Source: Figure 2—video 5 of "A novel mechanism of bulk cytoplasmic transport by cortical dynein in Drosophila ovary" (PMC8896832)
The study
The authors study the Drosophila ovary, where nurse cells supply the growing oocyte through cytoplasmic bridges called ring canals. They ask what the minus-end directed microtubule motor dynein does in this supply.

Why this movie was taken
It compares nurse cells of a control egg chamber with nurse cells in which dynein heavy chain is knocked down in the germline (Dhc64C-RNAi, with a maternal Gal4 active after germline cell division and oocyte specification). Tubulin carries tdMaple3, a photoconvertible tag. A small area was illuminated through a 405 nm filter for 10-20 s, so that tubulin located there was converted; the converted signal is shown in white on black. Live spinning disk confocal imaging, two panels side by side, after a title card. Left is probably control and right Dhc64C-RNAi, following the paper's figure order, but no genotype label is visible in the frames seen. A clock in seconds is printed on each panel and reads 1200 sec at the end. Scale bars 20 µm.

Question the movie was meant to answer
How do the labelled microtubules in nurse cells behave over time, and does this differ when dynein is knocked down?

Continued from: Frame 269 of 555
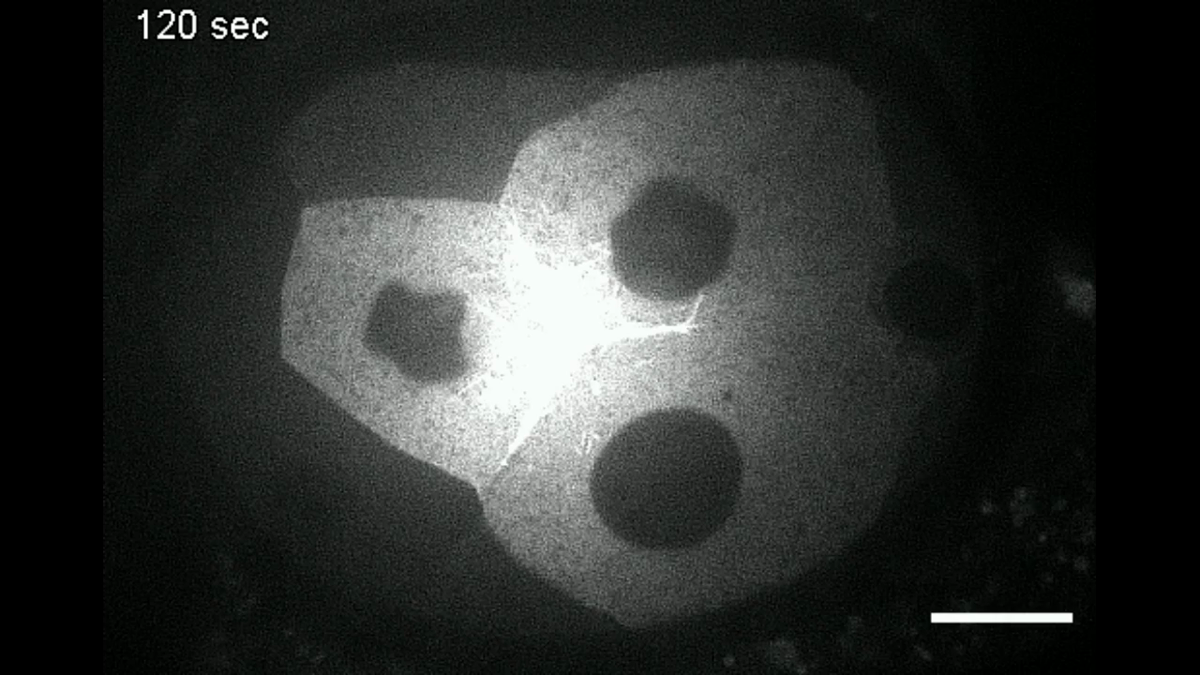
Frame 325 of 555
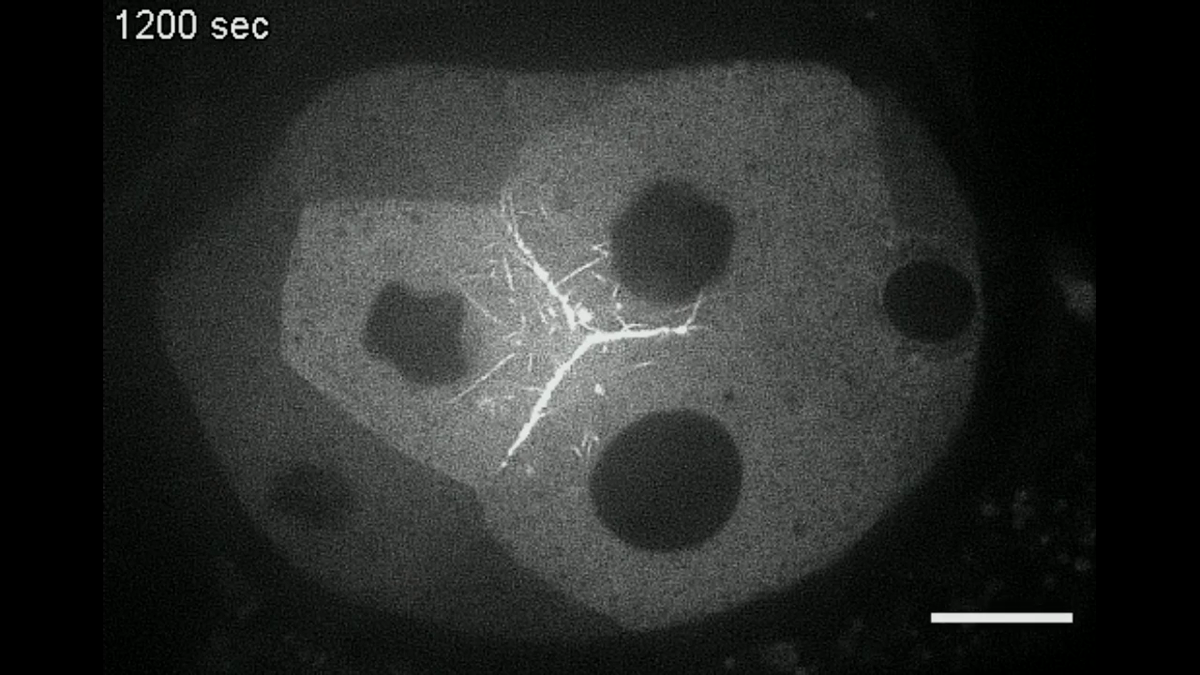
The nurse cells separate two kinds of tubulin behaviour: dimers mix within minutes, while marked polymer stays put for the whole replay. By 360 sec enough free tubulin has left the saturated patch to expose nearly the full array, and the three border bundles, the long filament beside the left-hand nucleus and the short pair above the lower nucleus keep their places to 1200 sec.

The bundle ends probably mark the limit of violet light rather than true microtubule ends, since border lines ran through the patch before conversion. Sliding or treadmilling along the borders should shift or smear these ends, yet neither is evident. Some small cytoplasmic filaments change slightly, perhaps through local jostling or turnover.

Between cells, exchange continues slowly. A sharp step separates the right-hand nurse cells from the crescent of cytoplasm around the presumed oocyte nucleus, which stays dimmer than any of its marked sisters. It fills no faster than the lower-left cell: both have made only about half of their 20-minute rise by 360 sec, while the upper-left cell is further along. Different ring-canal routes could explain such differences. The last dimming accompanies a stopped clock, so it is not depolymerisation. The comparison genotype is still missing.

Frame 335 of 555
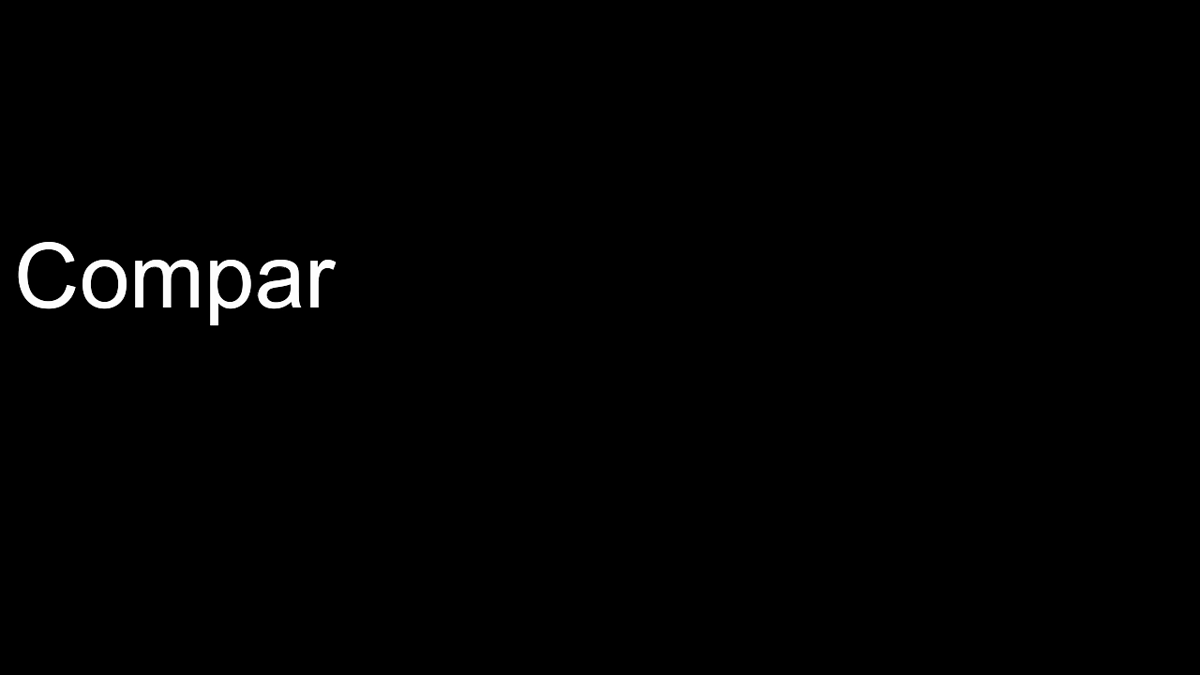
The nurse cells did nothing new here: the whole egg chamber dims evenly with the clock stopped at 1200 sec, with every border bundle and filament in place, and then a new title card begins. Its unfinished word is probably "Comparison", so the second genotype may follow, but no cells are visible yet.

The free dimers give that comparison an internal control. Diffusion needs no motor, so converted haze should spread through nurse cells of either genotype at a similar rate, while only the polymer should differ if dynein moves microtubules. In that case, control filaments should leave the marked area or the border bundles should lose their shape, with unmarked cytoplasm gaining distinct filaments. If control bundles stay equally fixed, the stillness seen so far could not be blamed on lost dynein. If haze, organelles and filaments all shift together, bulk flow would be involved, whether or not the microtubules drive it.

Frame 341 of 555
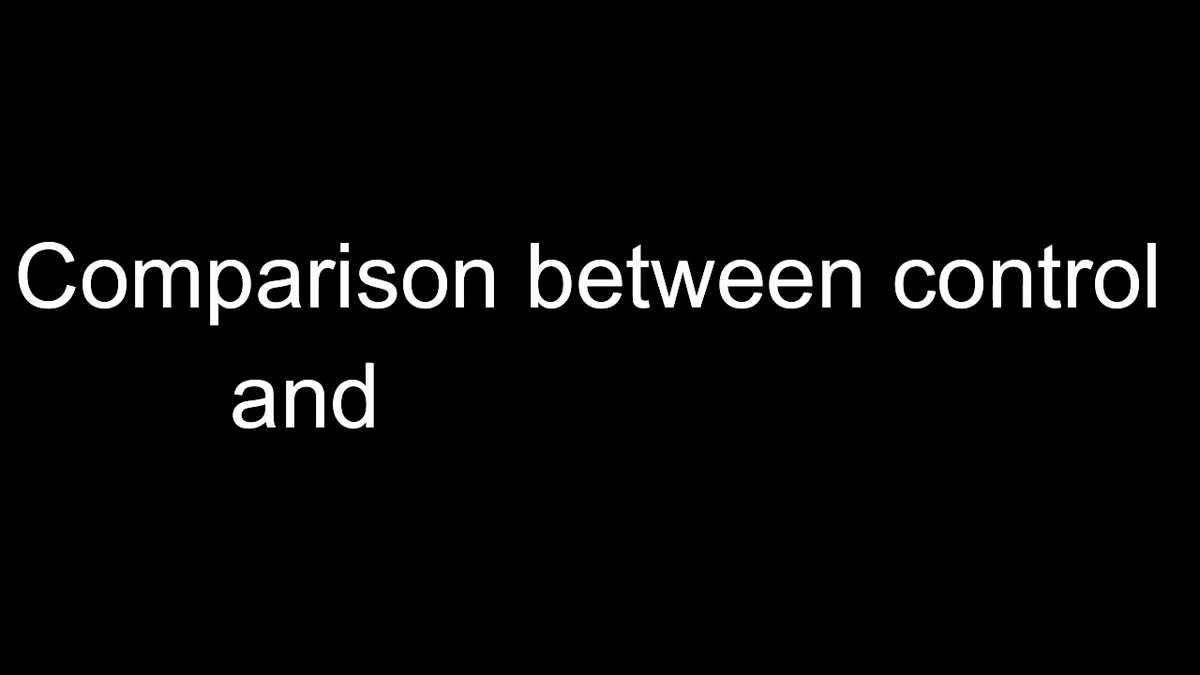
No nurse cells are visible in this interval, so neither genotype's microtubules can be judged. The title now reads "Comparison between control and", confirming that a control follows. Its second term is still missing but is presumably the dynein knockdown.

That control matters because dynein is not the only motor able to move microtubules. In Drosophila oocytes and neurons, kinesin-1 slides one microtubule along another. If the still egg chamber is indeed the knockdown, any kinesin-1 left in its nurse cells produced no clear displacement of the marked bundles over 20 minutes. Movement in the control would then point to dynein as the main mover, directly or through the cytoplasmic flow it generates. A fair comparison also needs chambers of similar stage, since nurse cells grow and rearrange their cytoskeleton as the egg chamber matures.

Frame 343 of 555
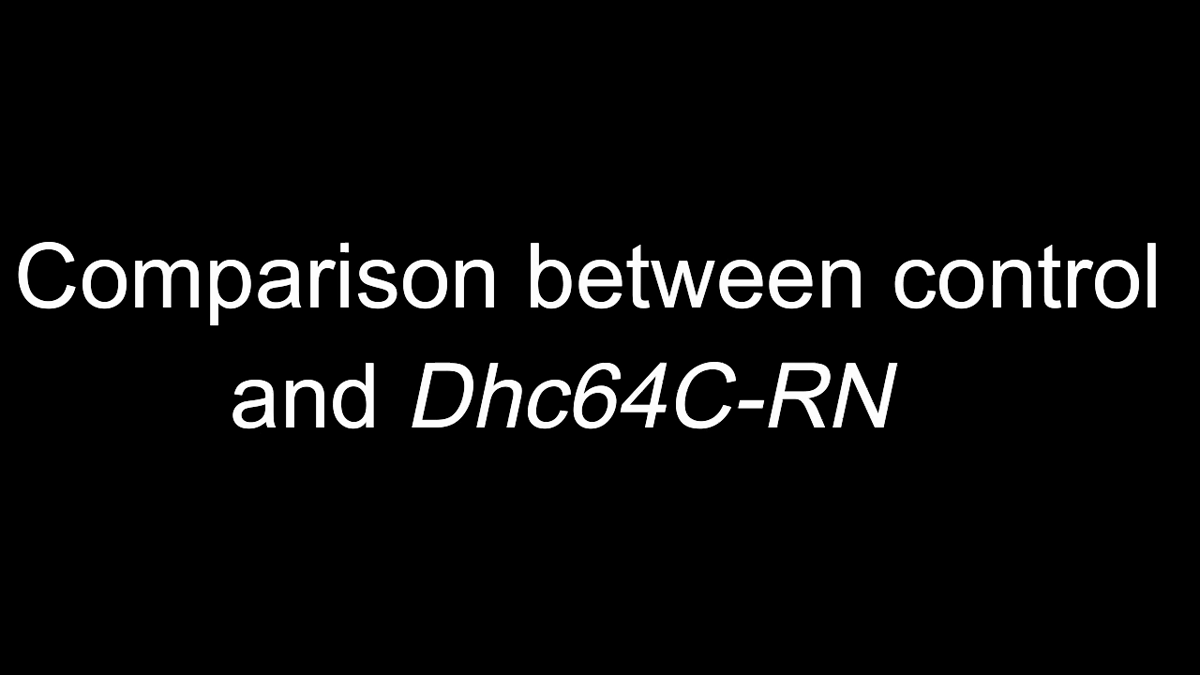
No egg chamber is visible in this interval, so neither genotype's microtubules can be judged. The title now names the second condition as far as "Dhc64C-RN", which supports the earlier expectation that control nurse cells will be set against the dynein knockdown.

Dhc64C encodes the heavy chain of cytoplasmic dynein, the subunit that holds both the ATP-burning motor ring and the stalk that binds microtubules. Losing it should therefore remove all of dynein's force at once: dynein walking with cargo and any dynein fixed at the cortex or on organelles that pushes microtubules. A difference between genotypes would show that microtubule movement needs dynein, but not where the motor is anchored, or whether it acts on the filaments directly or by stirring the cytoplasm. RNAi may also leave some heavy chain, so any residual movement in the knockdown would not rule out dynein as the driver.

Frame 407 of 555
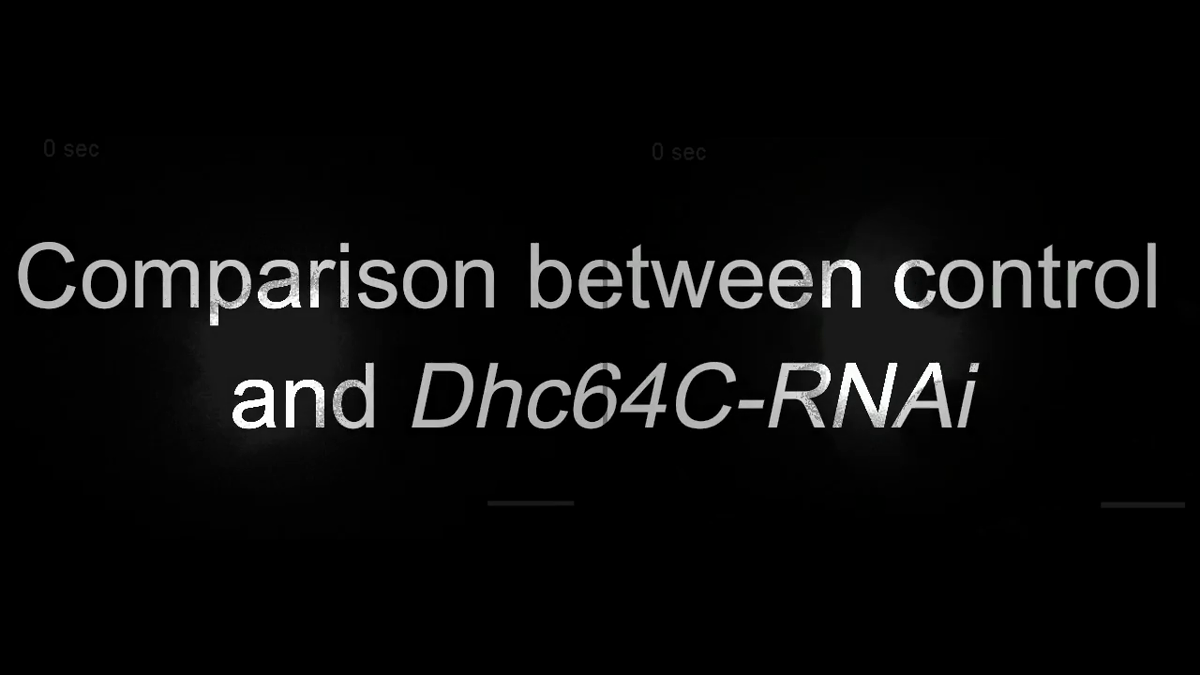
Both egg chambers appear at 0 sec with one compact patch of converted tubulin, so the two genotypes will be compared from a similar starting point. The image is still fading in, so how far free dimers have already spread around each patch cannot be judged. The title is complete, naming control and Dhc64C-RNAi, but the panels carry no genotype labels, so control on the left remains an inference from the title's order.

The right-hand patch has a bounded upper edge and lobes above and below its saturated centre. This recalls the membrane-limited haze of the earlier still chamber, so it is probably the same cells, although the image is too faint to be sure. The left-hand patch is rounder and fades gradually on its lower side, perhaps because it lies farther from nurse cell membranes. Those local borders will shape dimer spread whatever dynein does, so the haze should not be compared too literally.

The scale bars are nearly equal, so filament displacements can be compared directly. No filaments or movement can be judged yet in either chamber.

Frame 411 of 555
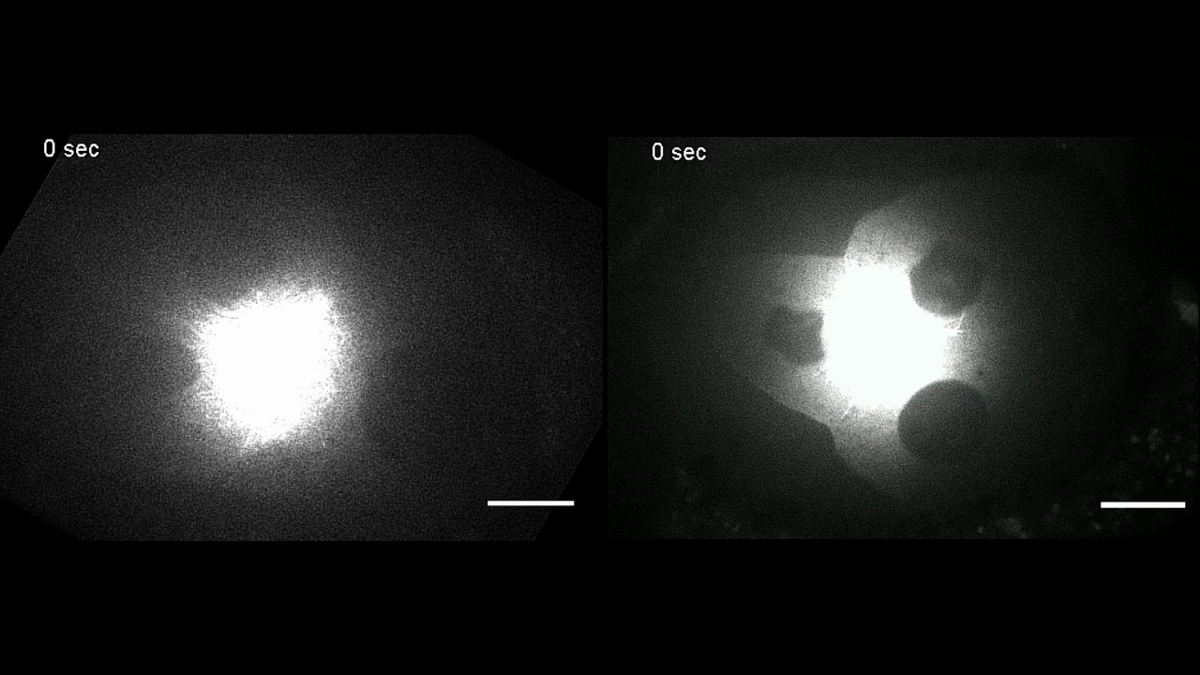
The right-hand nurse cells are the still chamber seen earlier: the same three nuclei, the same membrane steps and the forked filament tip beneath the upper nucleus are all recognisable. Free dimers already fill much of these illuminated cells. With the first title claiming immobility after dynein knockdown, this makes the left chamber the probable control, though neither carries a label.

In the left chamber the patch margin is frayed, and a few short projections, most on its left and lower edges, may be converted filaments reaching into open cytoplasm. They are barely clearer than the surrounding haze, so the arrangement of this polymer is still largely hidden by the saturated centre. Its haze falls off gradually, without obvious membrane steps, which suggests that few dimers have yet reached the cell borders.

The clock stays at 0 sec and nothing moves. The cytoplasm beyond the patch is unsaturated and holds no distinct filament, which gives a clean background against which any control movement can be judged.

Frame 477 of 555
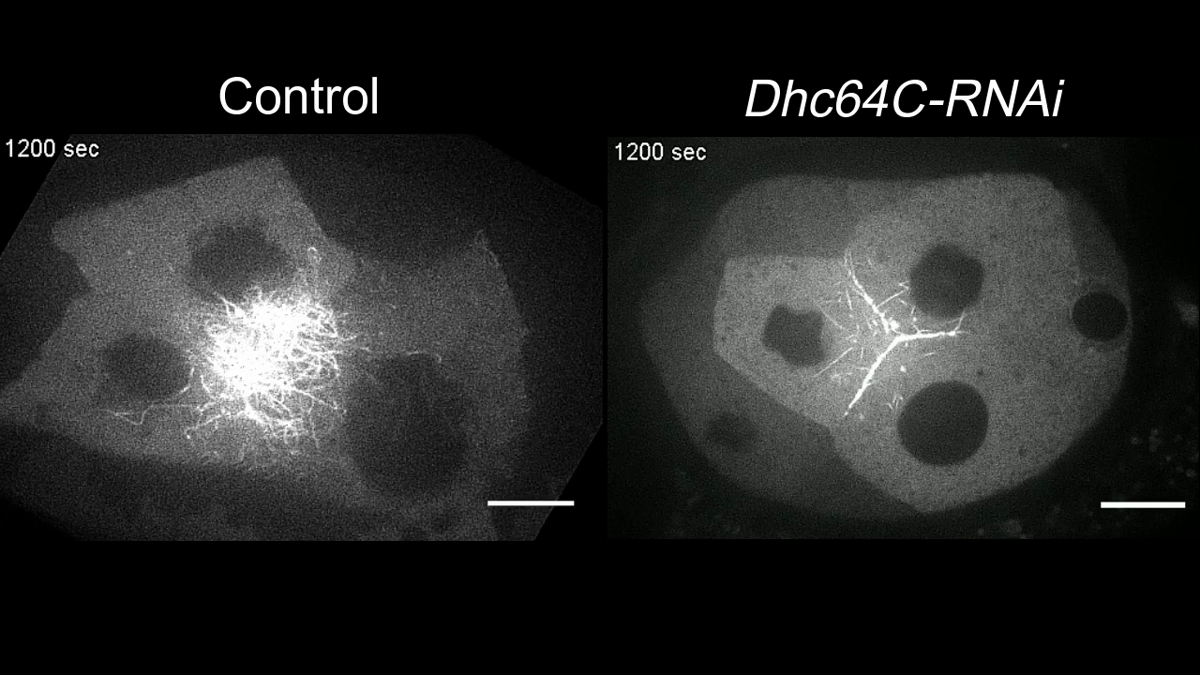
The control nurse cells rearrange their microtubules, while the dynein-depleted cells hold theirs still; labels now confirm that the earlier still chamber is the knockdown. By 60 sec a hooked control filament lies about 10 µm beyond the patch, near the large right nucleus, where none was visible at 0 sec, and by 120 sec it has gone. As free dimers disperse, control polymer appears as a dense tangle of curved filaments whose pattern is largely replaced within 5 min, whereas the knockdown pattern is nearly the same 10 min later. By 1200 sec separate bright filaments lie about 20 µm outside the original patch.

Beneath the left nucleus one filament can be followed for part of its way. From 960 to 1200 sec its leading end advances about 8 µm, roughly 30 nm/s, along a curved track whose bend stays in place, as expected of a filament gliding lengthwise. Growth is not excluded, but diluted dimers should give a fainter filament. Nuclei keep roughly their places, which argues against whole-cytoplasm flow.

Curved control filaments suggest pushing or buckling forces; those left in the knockdown are straighter and fixed. Dynein, probably anchored at the cortex or on organelles, could supply that force. Most control polymer nevertheless stays near the patch. Membrane steps appear in the control as dimers reach the borders, so dimers spread in both genotypes, as motor-free diffusion predicts.

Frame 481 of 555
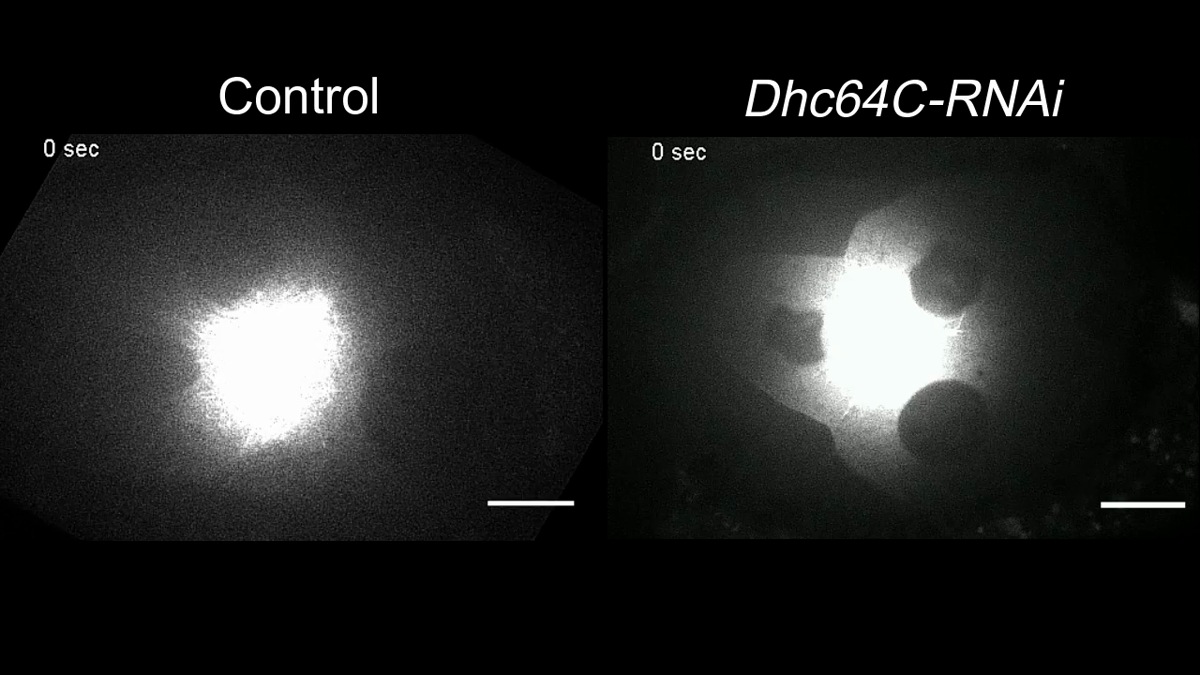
The nurse cells have not regathered their tubulin: both clocks return to 0 sec as the comparison replays. Seeing the end beside the start strengthens the case for microtubule movement in the control. At 0 sec no distinct filaments can be made out beneath the left nucleus or along the top of the large right nucleus, where curved ones lie at 1200 sec. Those regions are dark and unsaturated, so glare from the patch cannot have hidden them, although filaments could have entered from another focal plane.

A net 20 µm in 20 minutes would average under 20 nm/s, but that understates the episodes already seen. The hook that appeared about 10 µm out within the first minute would have needed roughly 170 nm/s if it came from the patch, which approaches motor speeds. The tangle still fills roughly its original footprint, so the force is probably intermittent and variously directed rather than sweeping the network one way. In the knockdown, the forked tip and lower filament again match bundle ends at 1200 sec.

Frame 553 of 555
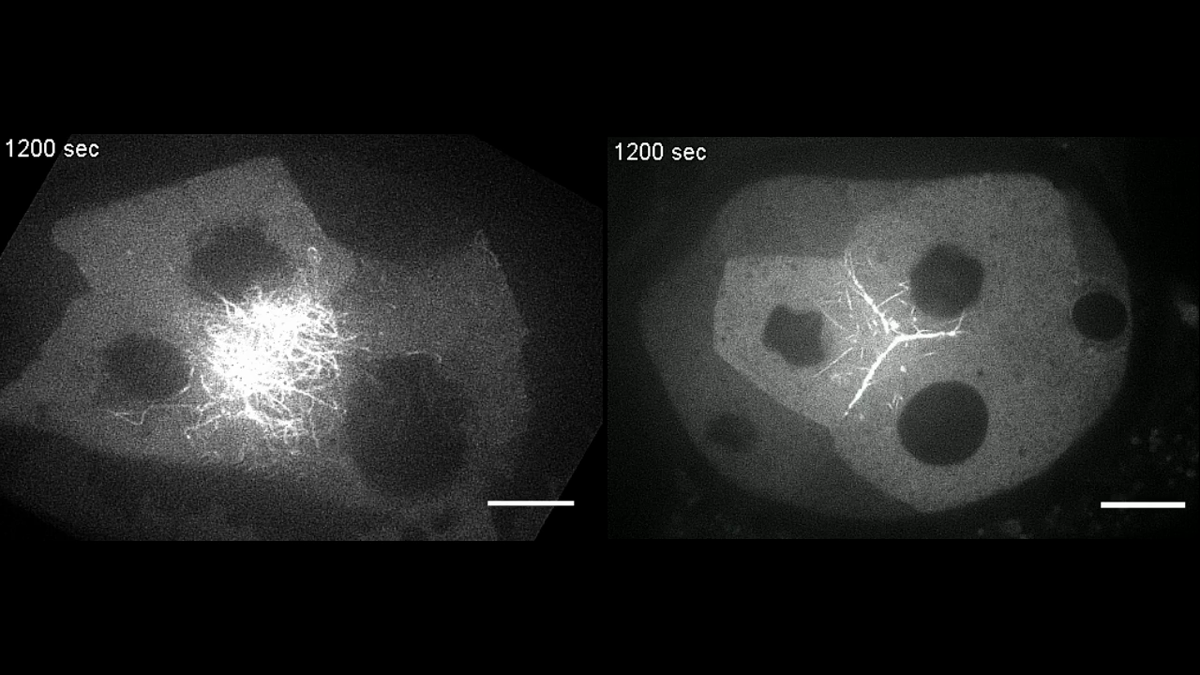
The control nurse cells keep working their microtubules throughout the 20 minutes, while the dynein-depleted cells hold theirs fixed. In the replay a hooked filament again lies outside the control patch at 60 sec, and another projects beside the upper nucleus by 660 sec. From 840 to 900 sec filaments reach from the tangle toward the large right nucleus and a faint arc already lies along its top. The filaments there then take a new shape at nearly every 60 s step, including the bright curved one at 1140 sec. Steps this long are too coarse to link one shape to the next, and arrival from another focal plane remains possible. The filament beneath the left nucleus is the exception, since its leading end creeps forward at about 30 nm/s from 960 sec.

In the knockdown, the three border bundles and even the short pair above the lower nucleus keep their places from 180 to 1200 sec, though dimers still spread. In this pair of chambers dynein is therefore needed for microtubule movement rather than tubulin mixing. Moving filaments could drag surrounding cytoplasm and help supply the oocyte, but this movie tests neither that drag nor where dynein is anchored.

